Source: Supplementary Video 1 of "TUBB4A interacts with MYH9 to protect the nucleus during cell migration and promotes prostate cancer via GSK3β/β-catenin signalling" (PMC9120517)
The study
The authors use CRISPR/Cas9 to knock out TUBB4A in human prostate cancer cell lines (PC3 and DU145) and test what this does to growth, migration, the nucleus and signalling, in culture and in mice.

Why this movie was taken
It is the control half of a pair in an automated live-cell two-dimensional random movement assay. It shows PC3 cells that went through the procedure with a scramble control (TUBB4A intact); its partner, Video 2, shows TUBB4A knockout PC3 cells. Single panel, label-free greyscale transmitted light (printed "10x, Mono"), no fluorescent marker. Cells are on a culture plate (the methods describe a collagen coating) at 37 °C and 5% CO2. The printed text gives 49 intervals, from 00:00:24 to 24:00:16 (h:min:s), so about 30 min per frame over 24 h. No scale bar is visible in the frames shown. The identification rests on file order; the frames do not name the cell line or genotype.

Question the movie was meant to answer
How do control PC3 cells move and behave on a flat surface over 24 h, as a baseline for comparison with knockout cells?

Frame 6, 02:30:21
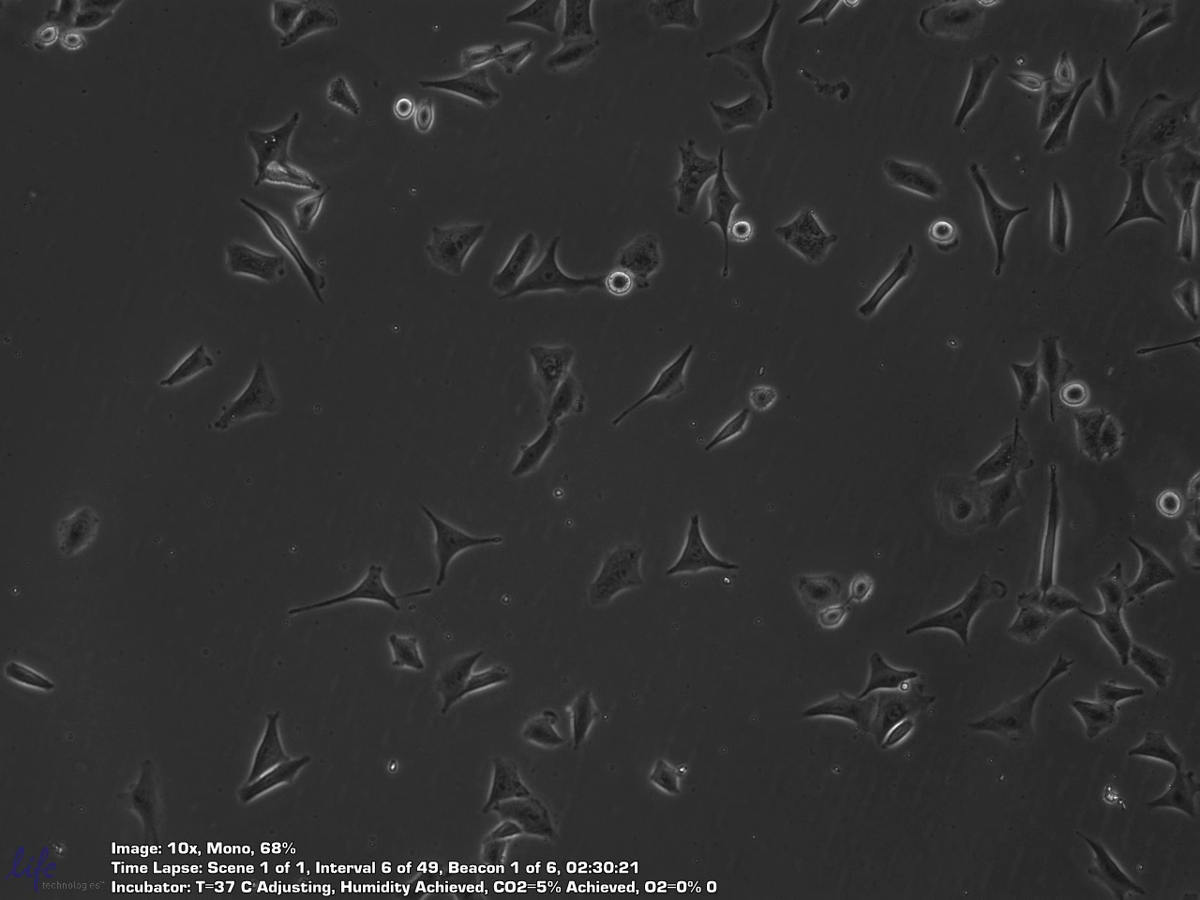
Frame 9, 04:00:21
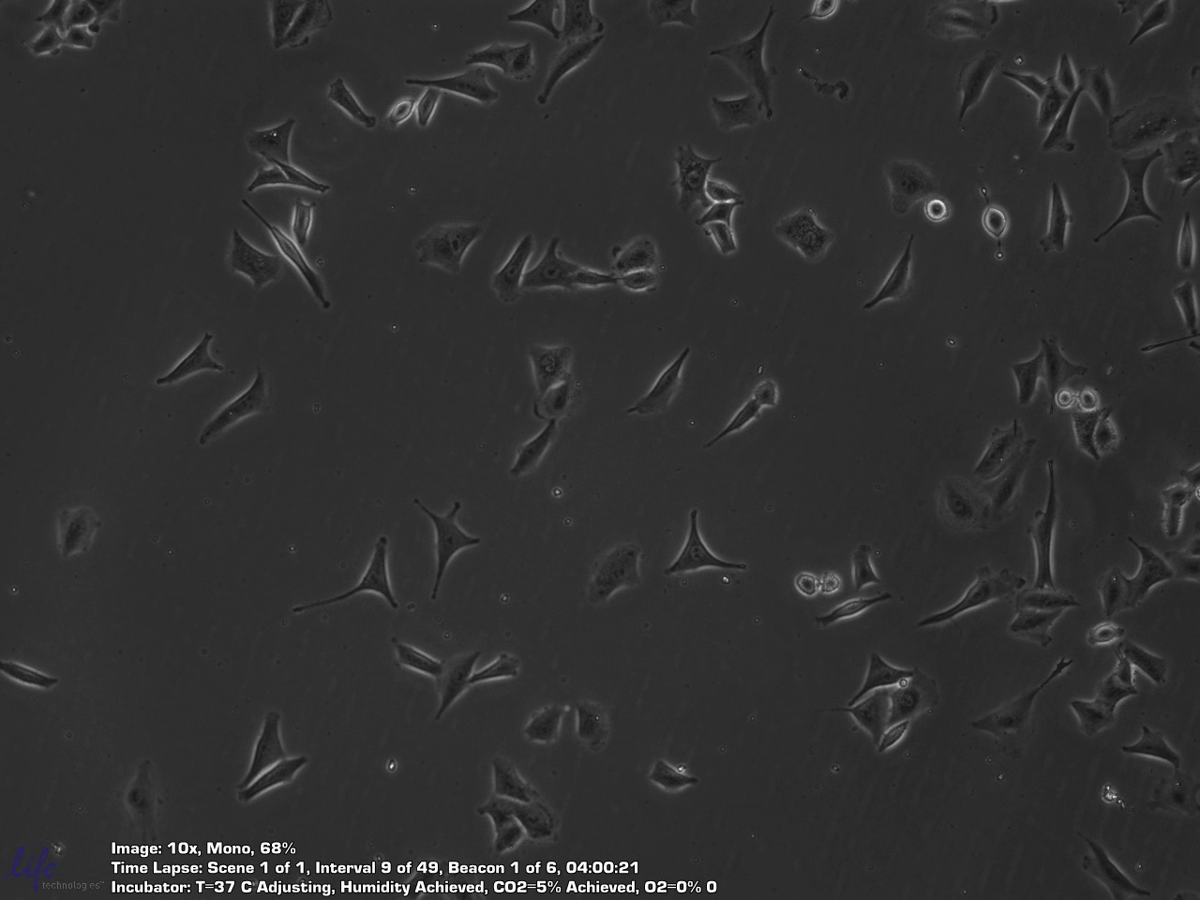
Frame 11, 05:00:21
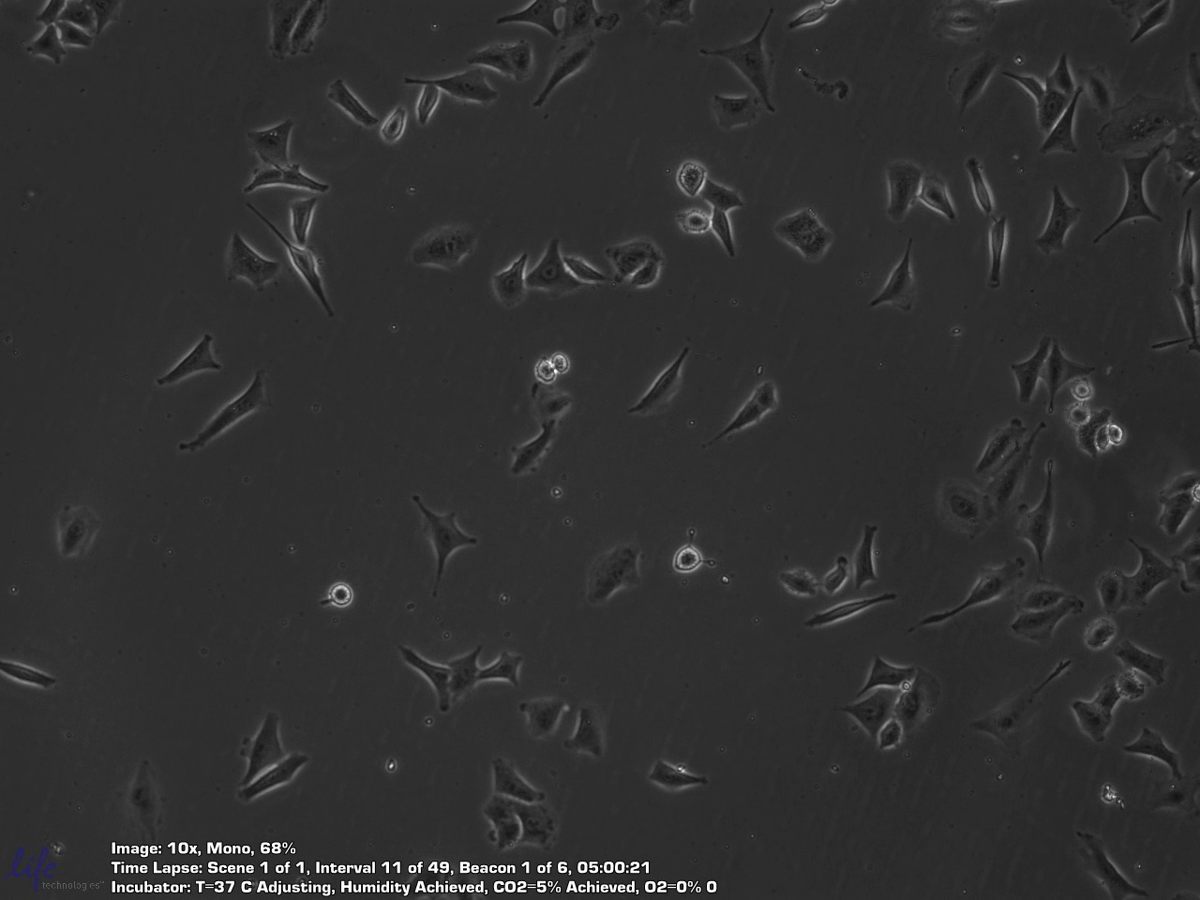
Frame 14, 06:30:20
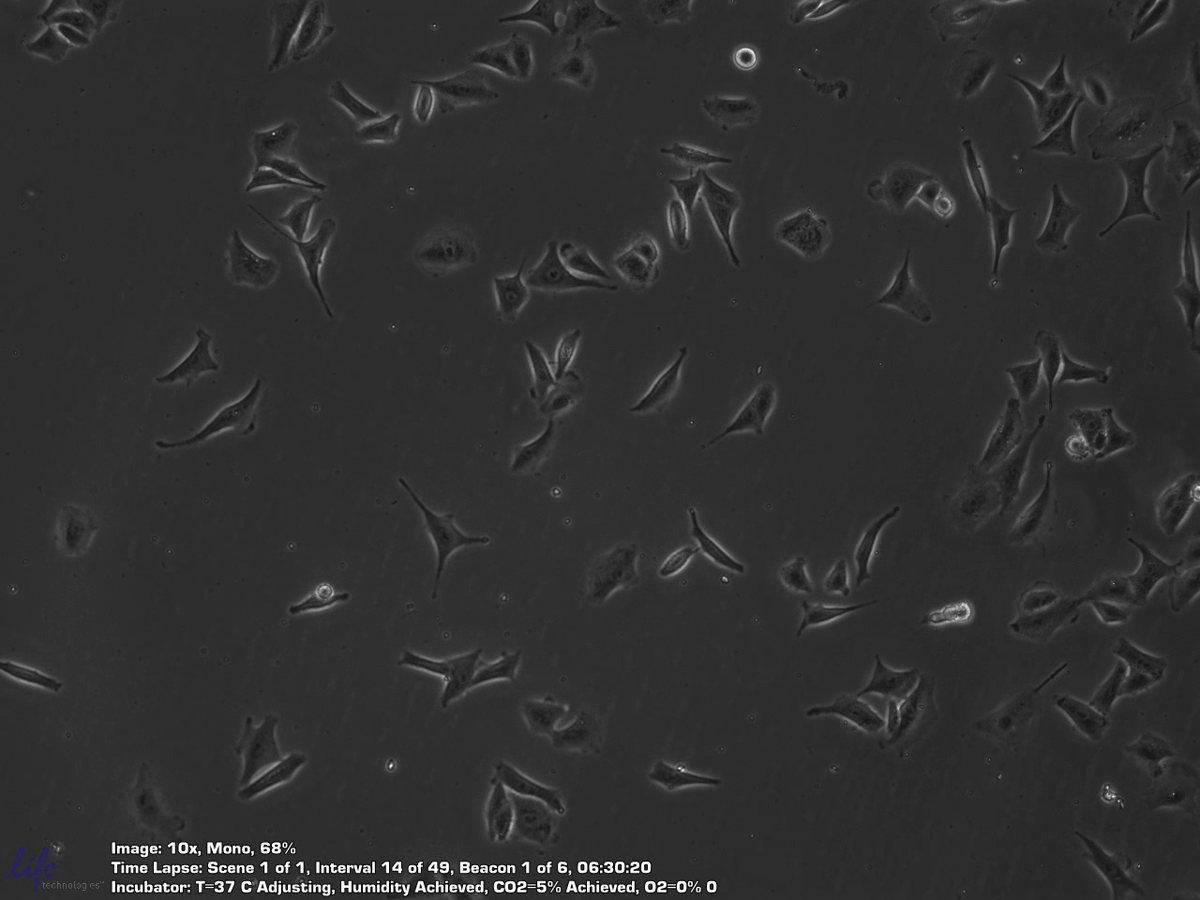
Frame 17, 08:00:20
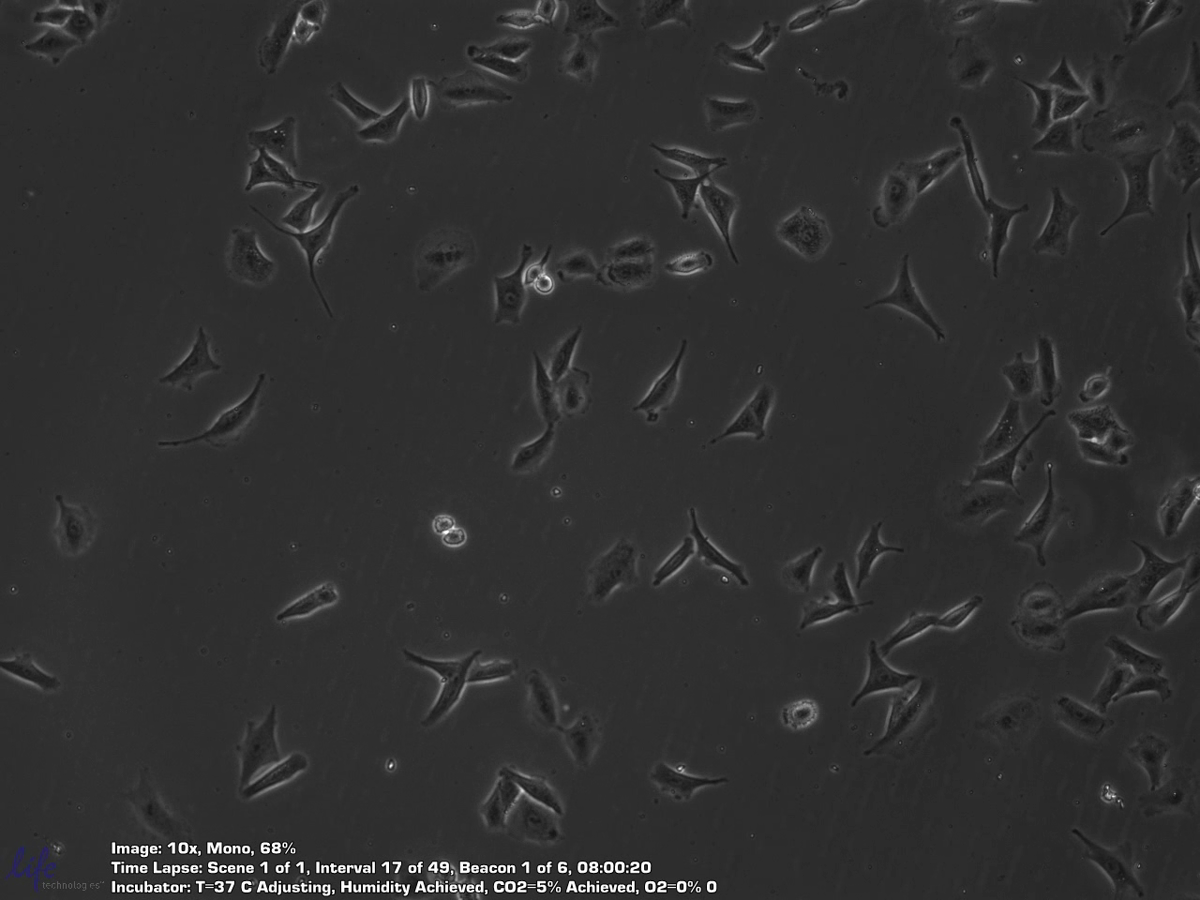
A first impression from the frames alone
One apparent flat cell, nearly static for about 20 h, yields about four bodies within two hours. Seen: after its neighbour moves off, this cell keeps one granular outline in one place until about 19:30. It becomes pointed at 20:30, shows a spindle plus sphere at 22:00, two large spheres at 22:30, three lobes or bodies around 23:00-23:30, and a lobed clump with about four dark centres at 24:00. The earlier reading was two apposed neighbours dividing close together, but no clear boundary or arriving second cell is visible in these frames beforehand. Alternatives: two tightly stacked cells (perhaps sisters), one cell inside another, or a single polyploid or binucleate cell dividing in stepwise, multipolar fashion. Known: polyploid cancer cells can divide in a multipolar or reductive way. This weakens my earlier confidence that tripolar or multipolar division is unnecessary here; the left-of-centre case differs because a boundary was visible before rounding.

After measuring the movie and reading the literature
Apparent single cell is a pair dividing together
What looked like one quiet, flat prostate cancer cell splitting into about four is most likely two tightly pressed cells, with a border between them glimpsed hours earlier, that rounded up within about half an hour of each other and each divided into two.

One event in one movie was tested. The test that would settle it, a membrane or DNA marker, cannot be run on label-free film, and my automatic seam score failed as a discriminator: 93 control blobs had a median of 11.0 and the target scored 5.0-16.6, because bright rims of thin single cells also score highly. What follows rests on what can be seen.

The first reader saw an isolated, broad, granular PC3 cell that stays still for most of a day, then seems to turn into about four bodies within two hours. The stillness is real: between frames 6 and 34 its centre moves no more than about 8 pixels. The burst of bodies is real too.

The claim that no boundary can be seen beforehand does not hold. A bright internal line is plain in frames 12, 13 and 19, about 05:30, 06:00 and 09:00, although it fades before one edge at 12-13 and is hidden in most other frames. A fainter cleft returns around 30-33 and a notch at 44. At 22:00 a stretched cell lies beside an already round one with a bright rim between them, and half an hour later both are spheres. A single cell with two nuclei would be expected to round up as one.

The end then needs nothing unusual. The right sphere shows two dark masses first; next, two small spheres sit at left beside a spreading body; then four dark centres appear. Two ordinary divisions slightly out of step would look like this at 30-minute sampling. Both spheres are at the large end of the range for dividing cells, and one exceeds the maximum at one threshold, so size does not exclude extra DNA.

Whether the two are sisters is untested. One other static cell in the movie divides and leaves daughters pressed together to the end, which makes it plausible. Related timing between sisters is known (rho 0.73 in a colon cancer line). A search for neighbouring divisions close in time found no excess over shuffled times in four movies, so one coincidence says little about synchrony.

The source paper uses the movie only to show movement; its text, Fig. S3, Figs 2 and 3 and the supplements examined contain no division or lineage analysis. Multipolar division of polyploid cancer cells is published, but this event is not good evidence of it. The earlier reading, two apposed neighbours dividing close together, is the better one, at about 92%.

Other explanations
1. One polyploid or binucleate cell dividing stepwise or in several directions. For: one outline in most frames, large spheres. Against: internal line at 12, 13, 19; half rounded while the other half is a spread cell at 45, where a shared cytoplasm should round as one. About 4%.
2. Daughters never fully cut apart, sharing a thin bridge or with partial furrow. Cannot be excluded at this resolution. About 3%.
3. One cell stacked on or inside the other. Against: halves lie side by side at 19, 30-33 and 43-45. About 1%.
4. (Within the two-cell reading) unrelated neighbours dividing together by chance, about 40% against sisters. Neighbouring division pairs: 1 seen against a shuffled mean of 1.3 in this movie, p = 0.74, so no evidence of synchrony beyond chance.

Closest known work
Nearest opened: PMC6299096 (passages). Sister cells of a colon cancer line have correlated intermitotic times (rho 0.73, 80 pairs), and unrelated cells at similar distances are not as similar. Same: close-together divisions of neighbours that may be sisters. Differs: lineage proven there; here one pair of unknown origin in PC3.
PMC6721694 (passages opened): polyploid cancer cells with bipolar and multipolar divisions, and a citation that 97% of binuclear HeLa cells form tri- or tetrapolar spindles giving three or four daughters. Closest to the first reader's reading; differs because two cells appear to exist here before mitosis.
Not opened, search openings only: PMC9957731 (polyploid giant cancer cells) and PMC10551030 (label-free cells overlap).
Left as new: nothing that this single event can support.

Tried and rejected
Automatic seam score as proof of a pair: failed, controls overlap the target, and the first version's second control also failed. Sphere size as a ploidy test: inconclusive, large end of range and above the maximum at one threshold. Excess of neighbouring synchronous divisions: observed against shuffled mean 1 v 1.3, 0 v 0.8, 11 v 11.9, 0 v 4.9 in Videos 1-4, no excess; the detector counts long-lived round cells as events, so this is weak. A lookalike clump in Video 3 did not repeat the event. Pair turning: line visible too rarely to follow.

